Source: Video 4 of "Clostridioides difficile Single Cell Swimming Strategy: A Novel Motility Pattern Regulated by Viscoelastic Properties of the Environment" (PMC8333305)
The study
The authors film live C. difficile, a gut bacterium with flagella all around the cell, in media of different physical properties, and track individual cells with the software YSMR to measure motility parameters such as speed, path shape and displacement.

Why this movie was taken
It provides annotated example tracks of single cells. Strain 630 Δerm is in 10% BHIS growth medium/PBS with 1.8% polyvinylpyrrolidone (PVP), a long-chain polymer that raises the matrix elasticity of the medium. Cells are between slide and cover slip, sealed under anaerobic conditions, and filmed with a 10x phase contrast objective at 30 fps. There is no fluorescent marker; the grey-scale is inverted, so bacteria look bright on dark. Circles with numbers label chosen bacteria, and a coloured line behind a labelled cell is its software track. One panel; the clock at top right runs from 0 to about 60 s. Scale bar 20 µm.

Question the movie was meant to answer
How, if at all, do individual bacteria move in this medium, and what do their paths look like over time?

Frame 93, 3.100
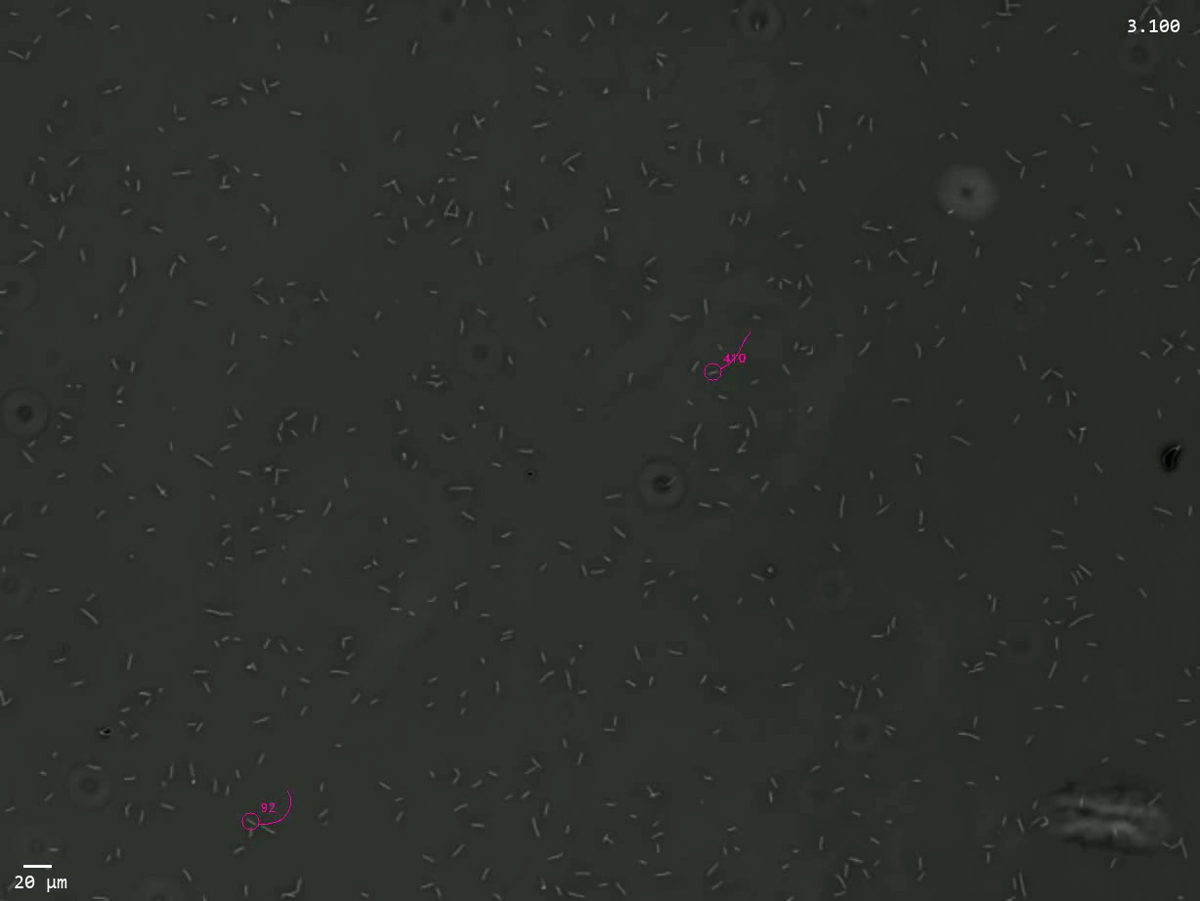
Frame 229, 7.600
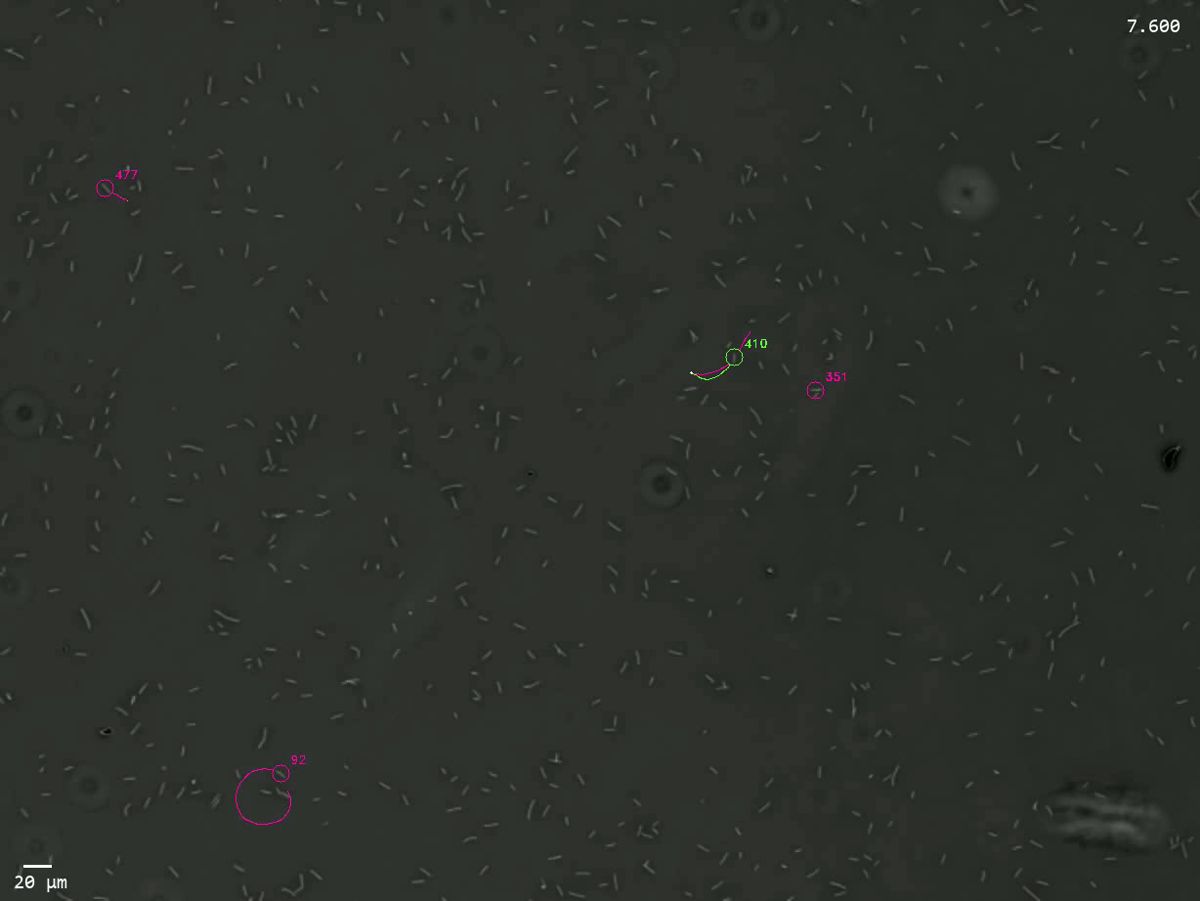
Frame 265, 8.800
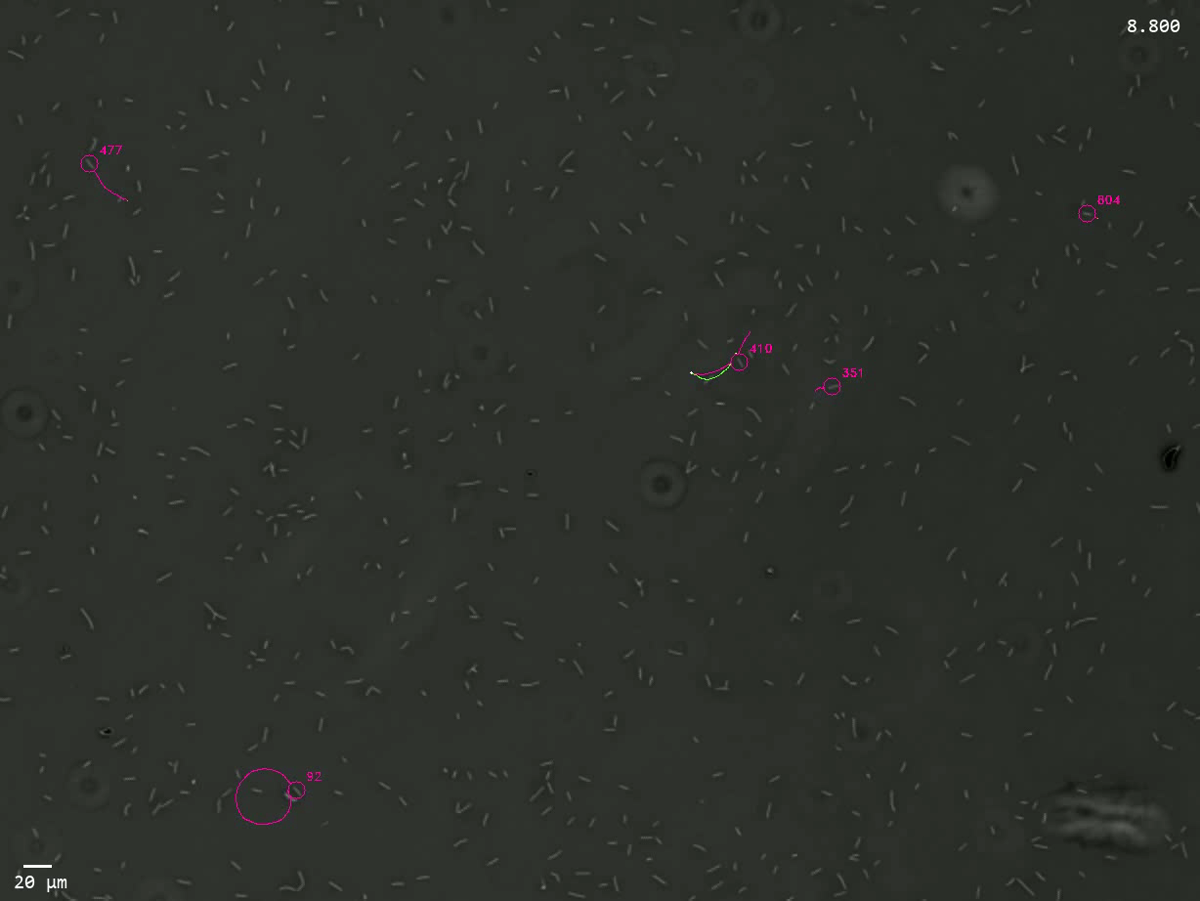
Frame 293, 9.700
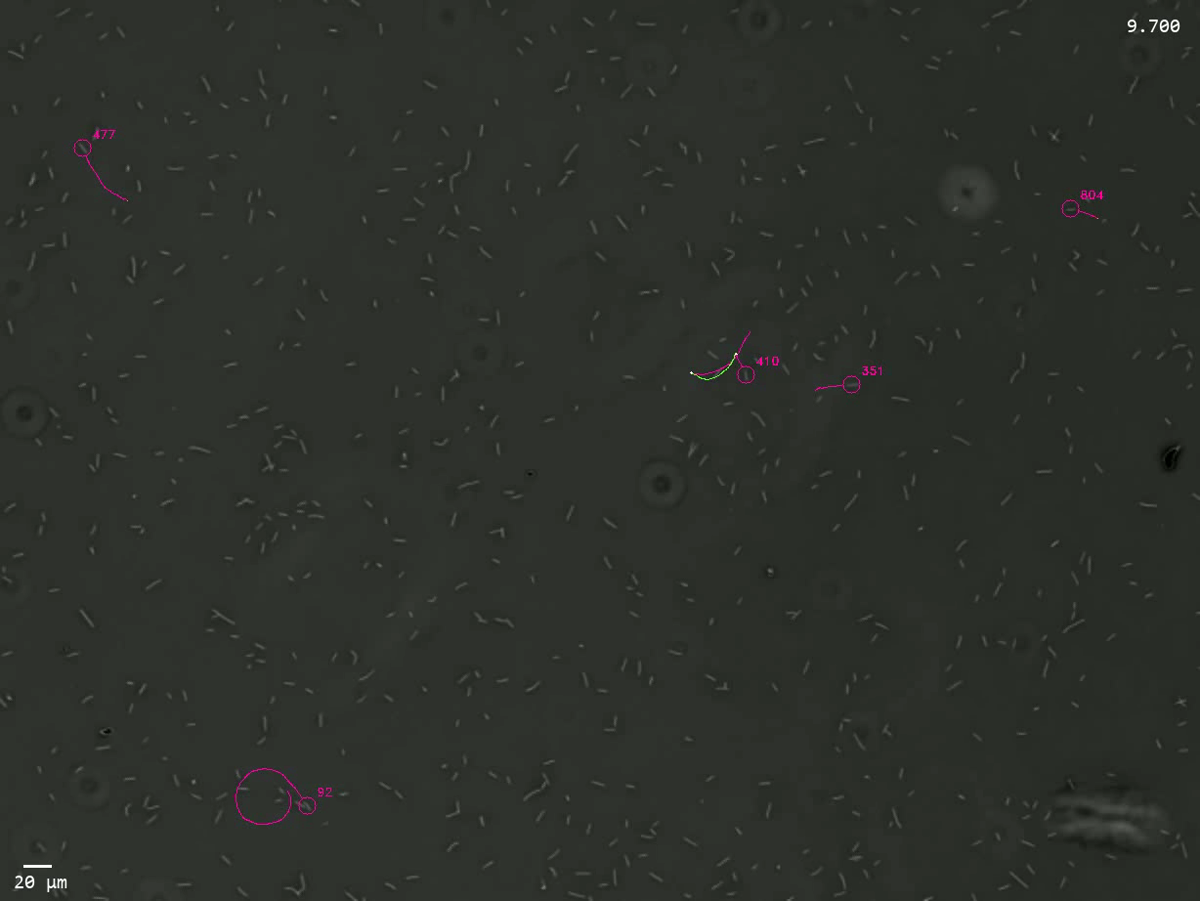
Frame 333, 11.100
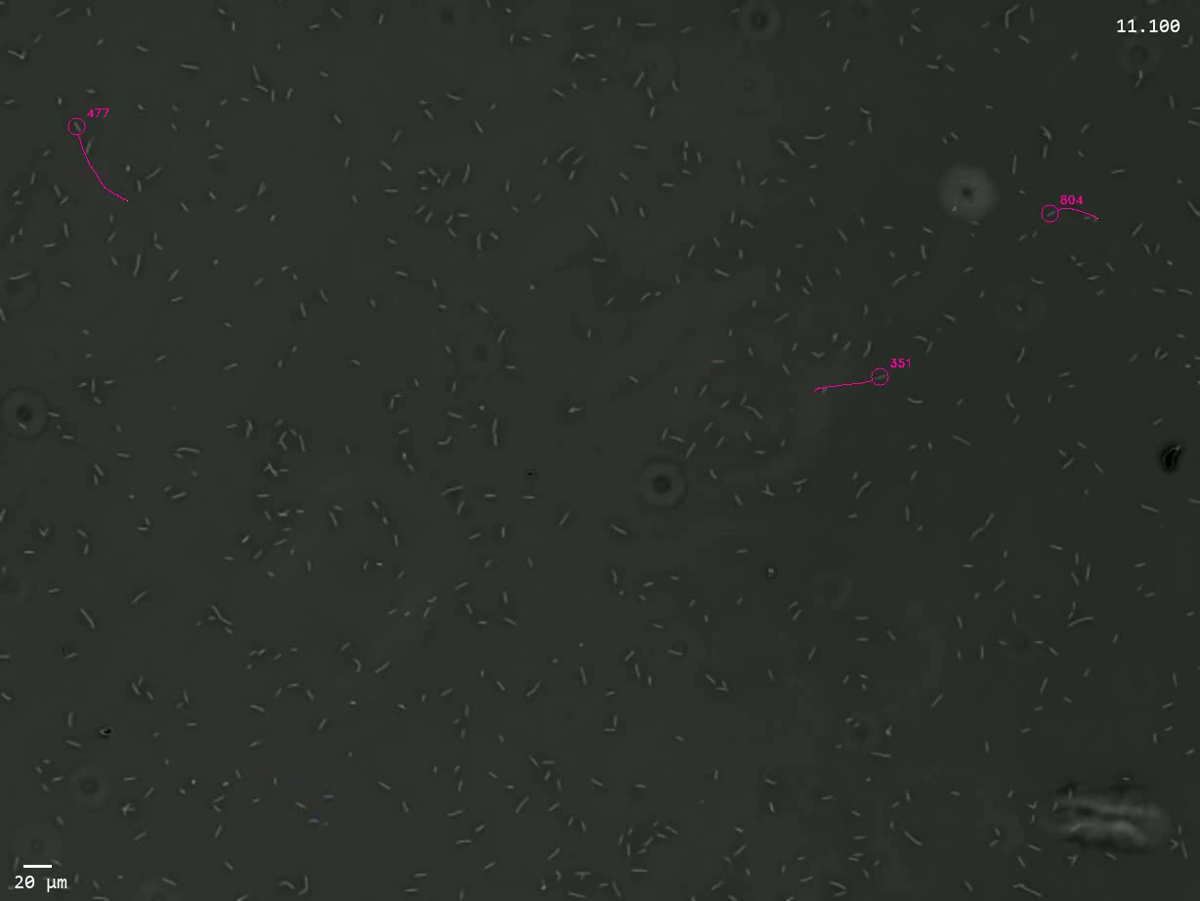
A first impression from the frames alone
A peritrichous rod swims in run-reverse fashion, swapping its leading pole instead of tumbling or turning round. Frames: 410 draws a hairpin (frames 103-229), 804 a zigzag (359-557), 373 a near retrace (717-877), and 1116 and 121 V-shaped paths (973-1178). Eleven of twelve tracked cells switch direction, and earlier notes found that at nearly every tracked switch the trailing pole became the leading pole. Established: E. coli, the standard peritrichous swimmer, mainly alternates runs with tumbles that randomise heading, whereas regular run-reverse is better known from polar flagellates. Inference: in this elastic medium C. difficile uses back-and-forth swimming as its main pattern, by motor reversal or by the bundle re-forming at the other pole. Imperfect retraces make it a local search that could suit mucus. The background does not predict this pattern.

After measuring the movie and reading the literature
Gut bacterium reverses instead of tumbling (already published)
In a medium with 1.8% polymer, C. difficile rods of strain 630 Δerm swim back and forth by letting the rear end lead after each brief stop; this is real and regular, but it is the main published result of the paper the movie comes from.

Clostridioides difficile carries flagella all over its body, and the textbook swimmer of that kind, E. coli, tumbles to pick new headings. The first reader saw labelled cells drawing hairpins and zigzags and proposed that they swap ends instead.

What cannot be tested comes first. No flagella are visible and there are no mutants, so motor reversal and a bundle re-forming at the other pole cannot be told apart. The control without polymer was too fast for the kept frame rate.

The movement itself is there. Cells 410, 477 and 121 back away from their stopping points with bodies unturned. Tracking every cell and carrying each rod's axis through the stop, 87% of 8183 switches turn 135-180°. Among turns above 90° the leading pole changed in 6576 of 6622 clean events, and in 7624 of 7841 without any filter. The rod's own brightness asymmetry kept its sign in 69 of 77 reversals, as within single runs. In a companion clip at 1.6% PVP the swap count is 522 of 523.

Several measurements narrow the claim. Some turns keep the same pole (46 clean, 217 unfiltered). Cell 92 only circles, 873 was not scored, and one event of 1444 could not be. The labelled cells are unusually persistent: motile tracks in general reverse about five times in 10 s with median runs of 9 µm, whereas labelled ones reverse two or three times over about 100 µm. At 3.2-3.6% PVP reversals are few, most switches are small-angle, and smooth curving is a comparable source of new headings. In 40 mg/ml mucin only 1 of 80 clean switches swapped the pole. Back-and-forth flips are commonest at low polymer and fade as polymer rises. So elasticity seems to lengthen runs and not to create reversing, and a back-and-forth search suited to thick mucus is not supported here.

None of this is a new finding. The source paper's abstract announces the pattern, Fig. 3 plots these same cells and shows 477 backing up, and the Discussion draws the same contrast with E. coli, the same likeness to polar swimmers, and asks the same question of mechanism. Figs 1 and 2 show the polymer dependence. Head-to-tail reversal in crowded E. coli is also known (PMC7326100). What I add is a count in unselected cells of one strain at one polymer level, which supports the published statement. The finding is correct but already explained, so it scores low.

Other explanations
1) Tumbling with random new headings: predicts broad angles; only 342 of 8183 switches are under 90°. Under 1% as the main mode. 2) U-turns with the same pole leading: 46 of 6622 clean and 217 of 7841 unfiltered turns above 90°, a minority that includes axis errors. Smooth curving without a swap is separate: 709 heading changes above 90° within 1 s against 13064 reversals in the main movie; at 3.2% PVP 160 against 269, at 3.6% 84 against 113 and at 40 mg/ml mucin 129 against 303, so at high polymer reversal is no longer the dominant way to change heading. That count includes axis glitches. 3) A body flip missed between kept frames: asymmetry sign kept in 69 of 77, no worse than within runs, but few events were testable. About 1%. 4) Tracking error or drift: drift near zero; backing-up visible by eye in 410, 477, 121. Under 1%. 5) Reversal forced by collisions: 477 has a neighbour behind it and none ahead; not scored event by event, so not excluded for some events. 6) Wall effect: the authors report the same motility on cavity slides; not measured by me.

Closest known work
Nearest opened: PMC8333305, the source paper: same movie, cells and conclusion. What is left is only my count of turn angles and leading pole in unselected cells. PMC7326100 (passages opened): peritrichous E. coli reverse head-to-tail in swarms and crowded quasi-2D layers, even without motor switching; same act, but set off by blockage, not a regular free-swimming pattern. PMC10098170 (searched inside for reversal terms, no match): C. difficile swimming velocity and nutrients. PMC13584743 (abstract only): reversal in polar P. aeruginosa.

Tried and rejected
The detector of a check and the circle finder of a check gave no output and were rewritten. Movie 1 without PVP: the paper reports about 18 turnarounds per 10 s, too fast for 7.5 kept frames per s with smoothing; this null is uninformative. Dose series: one clip per dose, about 10 s each, so run lengths are cut off, and the rise from 0.4 to 0.8% PVP and 2.5 to 5 mg/ml mucin is not a trend I rely on. The stricter event test did not support my first statement that Movie 3 repeats the pattern; that statement is withdrawn for 40 mg/ml mucin. The axis-step filter could hide fast body turns; loosening it lowered 99.3% to 97.2%. No test with flagella visible, mutants or a viscous non-elastic medium can be run here. The source text was opened early, before the tracking.

